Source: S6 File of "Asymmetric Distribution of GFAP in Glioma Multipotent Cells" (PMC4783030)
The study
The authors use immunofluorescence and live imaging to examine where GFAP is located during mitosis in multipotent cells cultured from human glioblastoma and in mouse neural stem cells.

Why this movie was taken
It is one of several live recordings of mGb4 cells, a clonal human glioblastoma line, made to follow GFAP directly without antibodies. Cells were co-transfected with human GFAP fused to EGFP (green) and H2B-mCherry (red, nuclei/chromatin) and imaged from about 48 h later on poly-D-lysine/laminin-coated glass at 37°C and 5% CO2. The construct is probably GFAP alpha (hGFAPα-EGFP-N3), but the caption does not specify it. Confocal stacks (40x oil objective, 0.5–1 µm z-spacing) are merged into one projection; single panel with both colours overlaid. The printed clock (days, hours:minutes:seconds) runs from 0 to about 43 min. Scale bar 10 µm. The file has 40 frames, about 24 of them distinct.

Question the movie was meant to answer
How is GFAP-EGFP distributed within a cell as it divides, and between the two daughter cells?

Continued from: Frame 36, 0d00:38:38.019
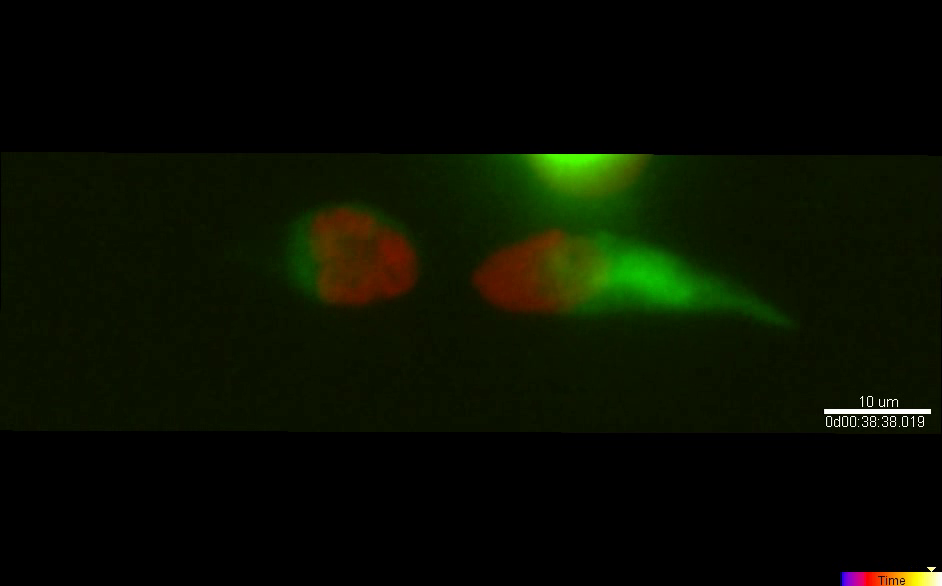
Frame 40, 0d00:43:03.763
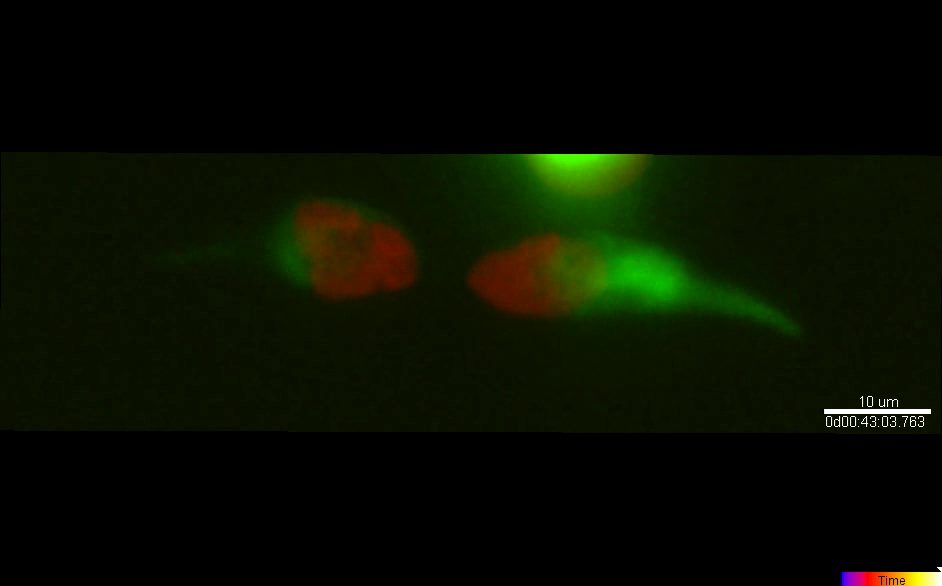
The far daughter is now respreading too, becoming polarised away from its sister. The faint haze noted earlier has become a thin GFAP-EGFP process reaching about 12 µm beyond its cell body, from about 5 µm, in two successive advances. At 1.5–2 µm per minute, this could be microtubule- and actin-driven outgrowth, or GFAP filling an existing process that the reporter had not shown. Its chromatin has lengthened from almost 10 to about 11.5 µm, entirely toward that process, so the nucleus is probably being flattened or drawn along as the cell spreads.

The near daughter's process tip advanced less than 1 µm and its shaft is slimmer, while dense GFAP-EGFP stays gathered beside the nucleus, supporting perinuclear regathering.

Both daughters now have opposed processes, but GFAP-EGFP remains strongly unequal, with most in the daughter that took the original process. In this one division, inheritance followed GFAP's position before cleavage; whether it affects daughter fate is not tested here.

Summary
This glioblastoma cell kept a GFAP-rich process while the rest of it rounded for mitosis. At 0 min GFAP-EGFP was concentrated in a swelling joined by a thin strand to the round body, where signal was faint. The H2B-mCherry band split by 1:06, and unlabelled spindle microtubules presumably drew the plates apart along the process axis. The body meanwhile travelled toward the swelling. Cell elongation from about 7:43 suggested anaphase B. A furrow, presumably driven by actomyosin, was definite by 12:08 and left at most a thread by 16:33, with no chromatin bridge; GFAP-EGFP was briefly enriched in its neck. The near daughter merged visibly with the process as it advanced (about 14:20 onward). From 18:45 to 43:03 both chromatin masses broadened and smoothed, consistent with nuclear rebuilding. The near daughter's process lengthened while dense GFAP gathered beside its nucleus, and the far daughter showed a faint process pointing the opposite way. Abscission was not seen.

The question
The movie answers this clearly for relative distribution in one division, but only partly in general. GFAP-EGFP was uneven before cleavage (0 and 5:31), mostly in the process, with a weak crescent on the same side. A smaller pool collected at the equator (9:55) and was about twice as bright in the neck as in nearby cytoplasm (12:08, 14:20), then left the cleavage site by 16:33. In the companion EGFP-only movie the neck dims as it thins, so squeezed soluble protein does not explain this. The daughter that took the process kept most GFAP-EGFP (14:20, 25:23, 43:03), roughly three to five times the far daughter's displayed signal. The process is very probably part of this cell, though the first frames alone could not exclude a neighbour. Overexpression, projection and the lack of a volume marker in this cell leave open endogenous GFAP levels, filament state and how common this is; another companion movie shows GFAP-EGFP dividing evenly.

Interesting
1. The body moved about 6–7 µm toward its process in the first 5.5 min, during anaphase. This resembles mitotic somal translocation of outer (basal) radial glia, where the soma jumps along its fibre just before cytokinesis, depending on myosin II and ROCK [PMC6710321]. Movement: confident; shared mechanism: speculative. Test with myosin II inhibition or laser cutting of the strand.

2. GFAP in the process did not visibly even out with the body during anaphase. In the EGFP-only movie, processes are dimmer than the body, so this is GFAP enrichment rather than volume. It may stay assembled there, shielded from mitotic kinases, or the thin strand may slow exchange. Retention: confident; cause: uncertain. Test with FRAP or photoconversion and phospho-GFAP staining.

3. The far daughter's process appeared on its pole side, beyond the chromatin cleft, mirroring its sister's. The centrosome may set this polarity, or GFAP may be filling an existing unlabelled fibre; the EGFP-only cell kept processes at both poles through division. Direction: fairly confident; cause: a guess. Test with membrane and centrosome markers, plus centrosome ablation, over many divisions.

